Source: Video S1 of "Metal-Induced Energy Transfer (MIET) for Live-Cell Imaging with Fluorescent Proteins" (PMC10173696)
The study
The authors test whether MIET imaging, which reads the height of a fluorophore above a thin gold film from its fluorescence lifetime, can be used in living cells labelled with fluorescent proteins.

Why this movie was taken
It is the long time-lapse of the actin cytoskeleton. It shows part of one living human osteosarcoma (SAOS-2) cell, 96 h after transfection with lifeact-mScarlet, which labels actin, including stress fibers. Focal adhesions are not labelled. Cells in this study were grown on collagen-I-coated, gold-covered glass at 37 °C and scanned with a confocal lifetime microscope. Single panel: colour gives fluorescence lifetime (bar 2 to 3.5 ns, blue short, red long); near the gold, shorter lifetime means closer to the surface. Intensity sets the opacity, so dim areas fade to white. 23 frames, clock printed from 0.3 h to 6.7 h, about 17 min apart. No scale bar is printed.

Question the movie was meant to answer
What do the cell outline, the actin fibers and their lifetimes do over several hours of imaging?

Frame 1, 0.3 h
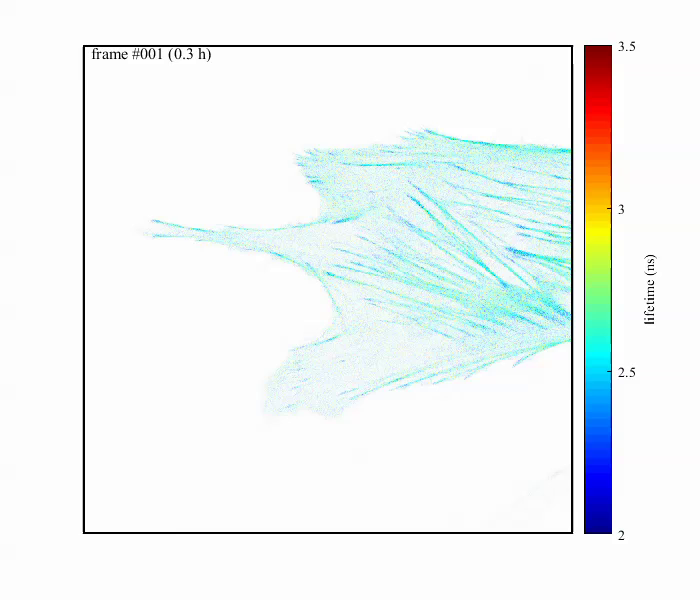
This SAOS-2 cell holds itself spread on collagen by pulling against it. In adherent cells generally, stress fibers are bundles of actin, crosslinkers and myosin II, and many end at integrin-based focal adhesions that pass their tension to the matrix. Adhesions are unlabelled here, so fiber tips only suggest where they sit. Lifeact-mScarlet reports filamentous actin, and its lifetime adds height, because gold quenches nearby fluorophores more strongly. The experiment asks whether outline, fibers and heights can be followed together for hours as the cell remodels.

At 0.3 h the cell is well spread and polarized, with two broad, thinly labelled lobes flanking a long, narrow process. Between these the margin curves inward and is partly lined by actin, the shape expected when a contractile edge is stretched between anchored points. Long fibers fan from a dense actin region toward the lobes and process, while others follow the cell's sides. Most fibers read about 2.4 to 2.7 ns, so they probably lie in the basal cortex; several ends and short thick segments read shorter, consistent with actin dipping toward adhesions. The process could be an advancing protrusion or a tail left by retraction; one frame cannot say which.

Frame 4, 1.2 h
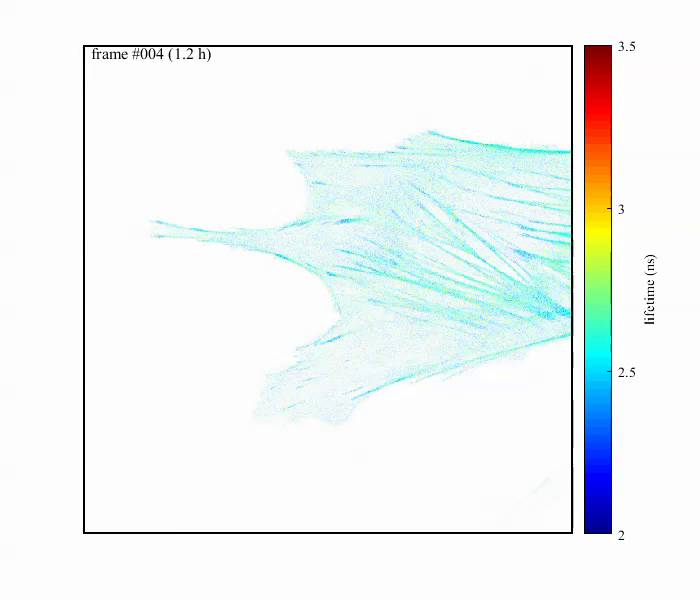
The cell is trading edge for edge: both lobes extend while its sides draw in, so it changes shape without spreading overall, and its visible area stays within about 1%. The first lobe's inner margin advances into the bay almost entirely by 0.6 h, and its bristly tip becomes a single pointed corner. The second lobe pushes out at least as much at its tip, while its inner margin draws in slightly and carries clearer short actin segments. Arp2/3-driven polymerization probably pushes these edges, and the segments may be actin building over young adhesions. The process tip slips back only a little and the bay beside the second lobe barely deepens, so the process is a firmly held extension so far.

Inside, the dense actin region has narrowed toward the cell body, and the steepest long oblique fibers have thinned, their outer ends slipping slightly inward. Myosin-driven contraction or partial disassembly could do this; the whole cell also dims after 0.6 h, so bleaching or focus could contribute. Fiber lifetimes stay mostly 2.4 to 2.7 ns, so no general height change is evident.

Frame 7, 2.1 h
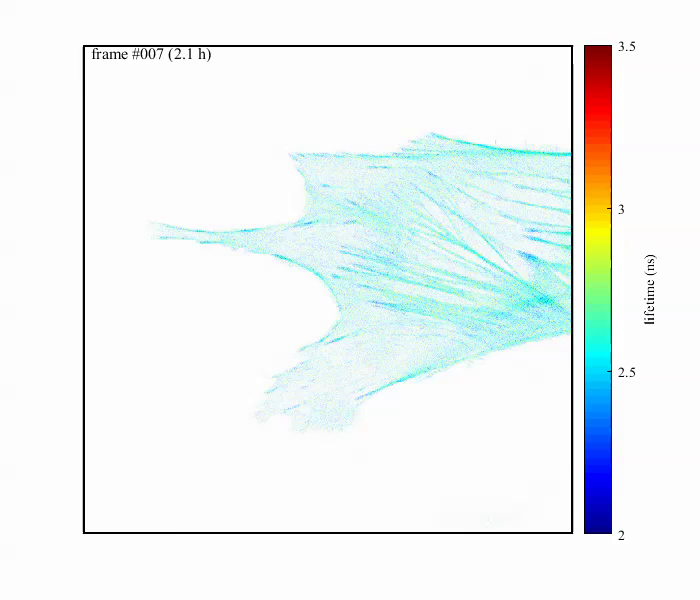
The cell has largely stopped extending its lobes and is rebuilding its contractile network while its long sides keep drawing in. The process and both bays nearly hold their positions, and the first lobe's pointed corner stays put. The second lobe creeps outward on its outer side, while its inner margin grows more toothed, with short actin segments at the teeth. Those segments probably mark anchored spots between which the edge sags under tension. Along the first lobe's side, actin gathers into a stronger, straighter edge bundle, as expected where a margin is pulled taut.

Inside, the fibers are sorted unequally. A bundle behind the second bay thickens and gains a short-lifetime outer end, and a short thick segment near the cell body also strengthens, consistent with actin building over adhesions close to the gold. Meanwhile the segment at the process base fades, and one long oblique fiber weakens as its neighbour thickens. Local assembly alongside disassembly would explain this unequal pattern. The dense region has broadened again. Overall signal jumps back between 1.8 and 2.1 h in thin sheet as well as fibers, so that recovery is probably optical and argues against bleaching alone.

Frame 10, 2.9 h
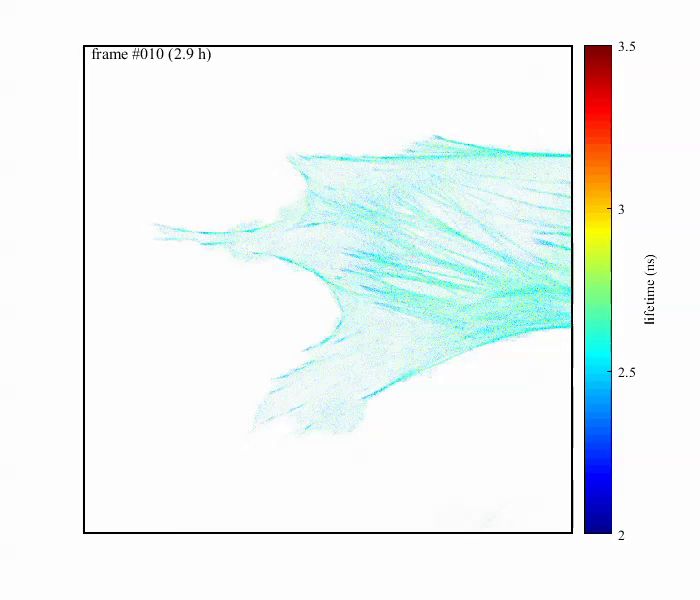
The cell is dismantling one internal anchor and redistributing its contractile actin while its main outer anchors hold. The short-lifetime segment near the cell body, which had strengthened by 2.1 h, is thin by 2.6 h and almost gone by 2.9 h, so any adhesion there was probably short-lived. Between 2.1 and 2.6 h the compact node where oblique fibers converged opens into a broad band with a curved bundle, as the nearby side margin continues to draw inward and smooths. Losing a local anchor would let myosin tension pull fibers into this arrangement, although turnover could also produce it. The oblique fibers lie flatter along the cell, by nearly 10 degrees on average, partly because the steepest ones fade. The new band reads about 0.03 ns longer than the node did, so its actin may sit slightly higher. Fiber ends facing the second bay keep shorter lifetimes, consistent with lasting attachment.

Thin, faint fringes appear around the process base by 2.6 h and in the first bay by 2.9 h, probably new lamellipodia or ruffles. The second lobe's notch deepens as an actin-lined spike and the rounded part beside it push out further, so it is mainly unequal protrusion. Protrusion has resumed locally without extending the process.

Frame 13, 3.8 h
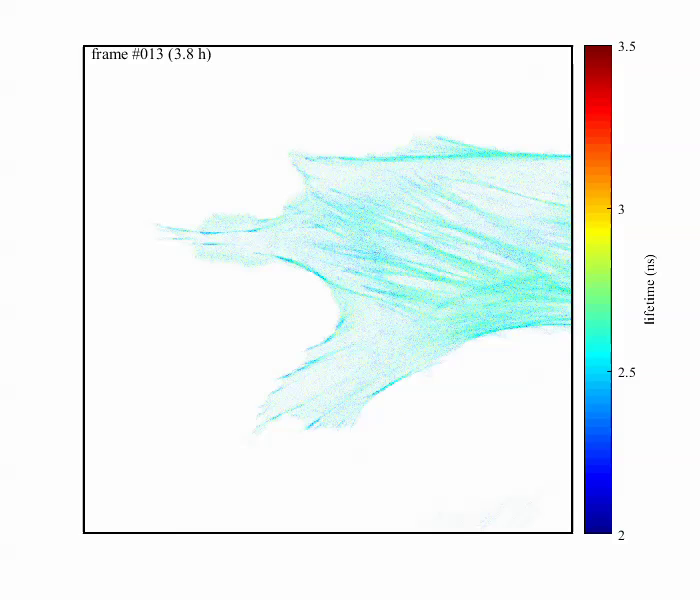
The cell is now pushing thin protrusions out along its process, using the existing process as a held frame. The fringe moves along the shaft straight away, making much of its advance by 3.2 h, then creeps on along both flanks until it covers much of the shaft by 3.8 h. It is faintly labelled and lacks thick bundles, as expected of lamellipodia built by branched actin. It also reads slightly longer lifetimes than older thin sheet of equal brightness, about 2.59 against 2.57 ns, so it may ride a little higher above the gold. The two actin-lined strands stay put and the process tip slips back only minutely, so protrusion advances toward the tip without extending it. This weakens the idea of a tail simply being withdrawn.

Inside, a short-lifetime group near the cell body fades, probably another local anchor being lost, while oblique fibers strengthen toward the process base and run more parallel. The second lobe's outer corner draws in as actin segments at its tip sharpen and fibers trail inward from them, suggesting that new attachments are taking load. Fiber lifetimes otherwise stay near 2.4 to 2.7 ns.

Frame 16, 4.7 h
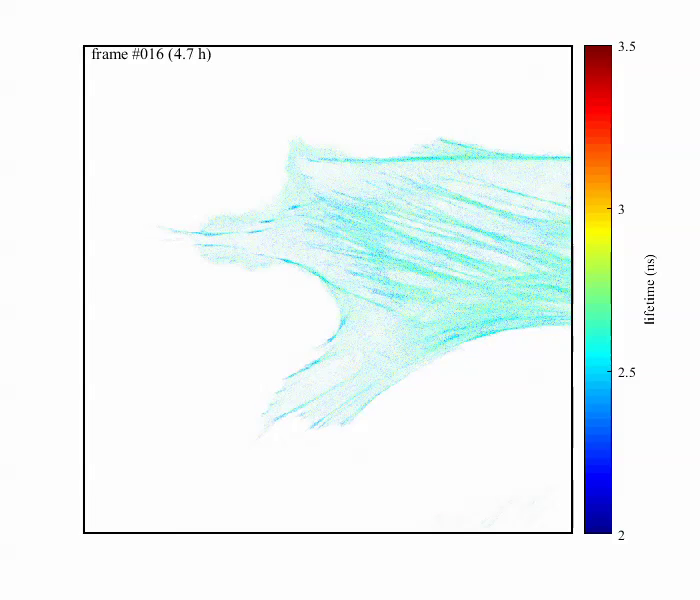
The cell has shifted protrusion from the process to the first lobe's corner. The process fringes first slip back slightly, from 4.1 h, and by 4.7 h have regained only part of their area, while one strand fades and shortens at the tip, so attachment there may be weakening. A faint fringe then appears at the corner by 4.4 h and by 4.7 h wraps it and fills part of the first bay, while the thick edge bundle behind it stays put. It is probably another lamellipodium, built on a held contractile frame. Short-lifetime segments at the process base strengthen from 4.1 h, before this fringe arrives, consistent with adhesions forming where the edge will advance.

The second lobe narrows from both sides. The strong bundle end at its outer corner is lost by 4.1 h and that edge smooths into a concave curve. In the same frame a new short segment appears farther back along this side and strengthens by 4.7 h, so the edge bundle has probably re-anchored closer to the cell body. Fibers still converge on the lobe's short-lifetime tips, which probably continue to carry load. Inside, the oblique fibers persist with mostly unchanged lifetimes.

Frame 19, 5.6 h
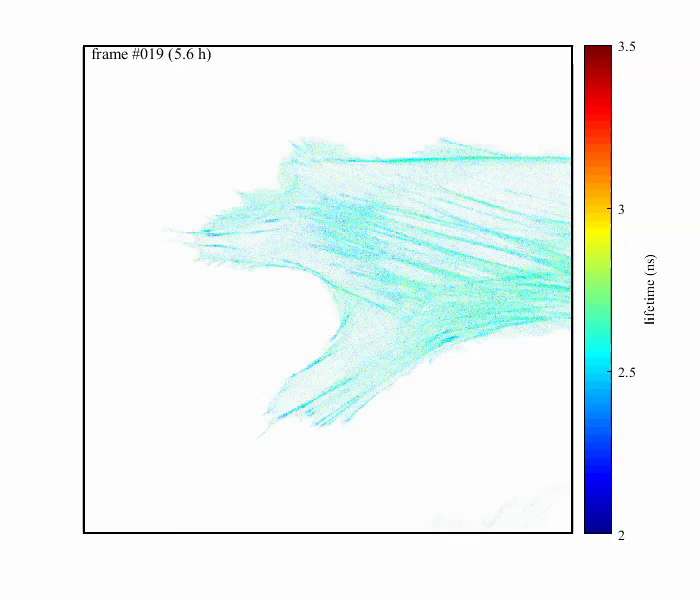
The cell is now turning protrusions into more structured edge and has opened a new protrusive site on its far side. Between the first lobe and the process, the thin sheet spreads further, mostly by 5.3 h, and the bay becomes shallower. Around the process, the fringe pushes forward at 5.0 h and then stops, and its smooth rim grows spikes and short actin ribs, probably filopodia-like bundles or actin building over young adhesions. The process tip slips back a little more, so the cell gains area around it rather than extending it.

The short-lifetime segments at the process base weaken but persist inside the advancing sheet, strung along the process strand, so the edge has moved past them and they probably remain anchored. Behind them, fiber ends give way to a denser actin meshwork. Fibers at the second lobe's tip thicken, probably under continuing load. The short segment along that lobe's concave outer side brightens to a peak by 5.3 h. By 5.6 h a faint, partly spiky fringe extends from the neighbouring side margin, reversing its long inward movement; local adhesion may have come before protrusion there. Most fibers show no sustained lifetime shift.

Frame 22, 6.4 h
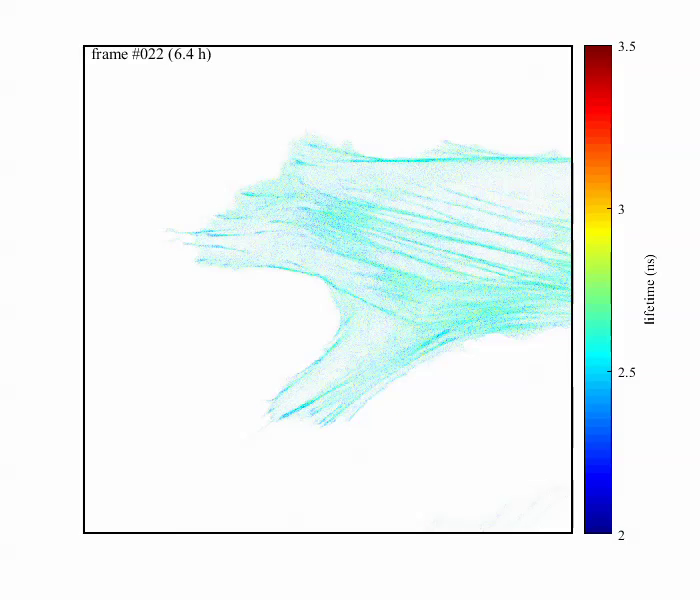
The cell is consolidating its recent protrusions, building actin structure into thin sheet while the main outline holds. Between the first lobe and the process, the margin fills in a little further, and by 6.2 h its fine ribs thicken into short segments that persist at 6.4 h. A similar segment sharpens at the end of the first lobe's edge bundle. This is probably actin building over maturing adhesions: in human osteosarcoma U2OS cells, adhesions elongate along a growing actin bundle, and their growth depends more on myosin-driven actin flow than on the size of the tension [PMC3726642].

On the far side, the fringe widens near the cell body by 5.9 h, spreads along the second lobe's outer side by 6.2 h, then draws back slightly. The short-lifetime segment there becomes parallel streaks, suggesting an anchor that has outlived the fringe's advance. A rounded fringe at the lobe tip lasts only briefly, so that protrusion failed to stabilize. The lobe's toothed inner margin has straightened into a continuous actin-lined edge. Inside, a fiber from the second bay becomes more continuous toward the dense band, perhaps linking edge and body tension. Oblique fibers persist, with no general lifetime shift.

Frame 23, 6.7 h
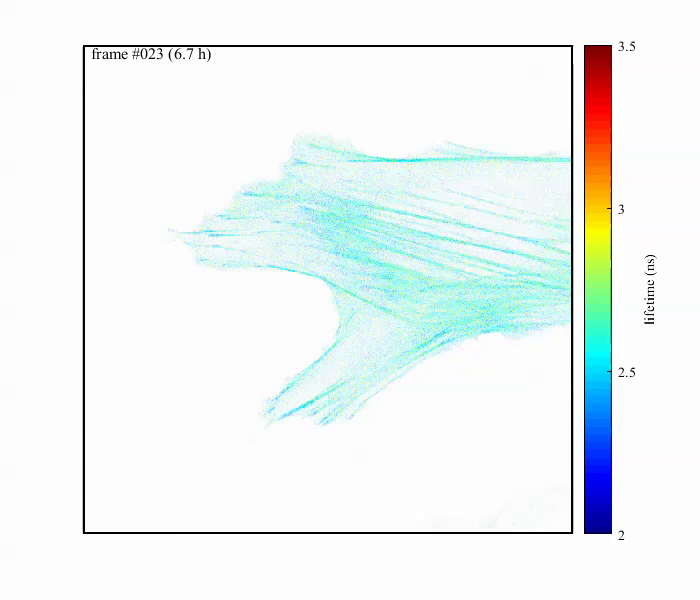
The cell mostly holds its shape in this last interval, and its main attachments persist. The process tip, the second bay and the second lobe's short-lifetime actin tips stay in place, and the oblique fibers keep their course, so the tension-bearing framework persists. At the first lobe's corner, the thin edge becomes rounder and more even, and the sheet beside the process gains slightly, probably by small lamellipodial adjustments.

The whole cell looks about 14% dimmer, thin sheet and fibers alike, so bleaching or a focus change explains most of the apparent fading. The streaks along the second lobe's outer side lose a little more contrast than that but remain in place, so the anchor there probably still holds. The segment at the end of the first lobe's edge bundle fades about twice as much as the cell around it, the best candidate for real disassembly of a recent attachment.

Over the whole movie, the edge and individual fibers turned over around a few durable attachments. Most fiber lifetimes stayed near 2.4 to 2.7 ns, with no general height change; the only hints of height were slightly longer lifetimes in the dense band after it formed and in the new fringes.

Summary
This SAOS-2 cell holds its shape through tension: actin bundles, probably contracted by myosin II, pull against anchored sites while thin actin sheets extend the edge between them. Lifeact-mScarlet shows the actin; adhesions are inferred. From 0.3 to 1.2 h the two lobes extend while the cell's sides draw in, so visible area hardly changes. By 2.1 h fibers were being sorted, some thickening as others faded. By 2.9 h a short-lifetime segment near the cell body was almost gone and the compact fiber node had opened into a broad band. Fringes, probably lamellipodia, spread along the process by 3.8 h, slipped back slightly, then wrapped the first lobe's corner by 4.4 to 4.7 h. By 5.3 h the first bay had partly filled, and by 6.2 h its new edge had gained ribs and short actin segments. The second lobe narrowed, its tip bundles thickening; the second bay held its place and the process tip slipped back slowly. At 6.7 h the framework persisted; most apparent fading then was a dimming of the whole cell.

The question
The movie answers this partly. The outline is clear: 0.3, 2.1, 3.8, 5.6 and 6.7 h show local protrusion and retraction without movement of the whole visible region, whose area falls about 4% by 4.4 h and then largely recovers. The side margin beyond the second lobe retreats until about 5.3 h, then protrudes. Fibers thicken, fade and realign, from a steep fan at 0.3 h to a flatter, more parallel set. Most fiber lifetimes stay near 2.4 to 2.7 ns, with shorter values at some ends and short segments, so no general height change is evident. Two small shifts of about 0.02 to 0.03 ns stand out: the dense band reads longer once it forms at 2.3 to 2.6 h, and new fringes read longer than older thin sheet of equal brightness. They suggest slightly higher actin, but the display gives no calibrated heights. Adhesions are unlabelled, only part of the cell is seen, and 17-min sampling misses fast edge cycles.

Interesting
1. The two bays behave differently: the first begins to fill by 2.9 h, and most strongly from 4.4 to 5.3 h, while the second keeps its concave edge throughout, apart from a fringe along its process side. Tension along the second bay's actin-lined margin may suppress protrusion. The difference is clear, the cause uncertain. Laser-cutting that edge bundle, or locally activating Rac, would test it.

2. The fan flattens throughout: the average fiber angle to the cell's long axis falls from nearly 40 degrees at 0.3 h to about 30 by 1.2 h, 20 by 2.9 h and 15 by 6.4 h, with the spread still narrowing late. The steepest fibers fade as well as turn, so selective loss may contribute as much as rotation. The largest later step coincides with loss of an internal anchor and opening of the node. The realignment is fairly sure, its cause a guess. Labelled paxillin and myosin II with traction force microscopy would test this.

3. At 4.1 h the edge bundle's end at the second lobe's outer corner is lost, and a new short segment appears farther back along that side. It brightens by 5.3 h, a fringe follows nearby at 5.6 h, and parallel streaks are still there at 6.7 h. The bundle may have re-anchored, and close contact may then permit protrusion. This is one event, so confidence is low. Dual-colour MIET of actin and paxillin, sampled every minute across many cells, would show whether the order repeats.

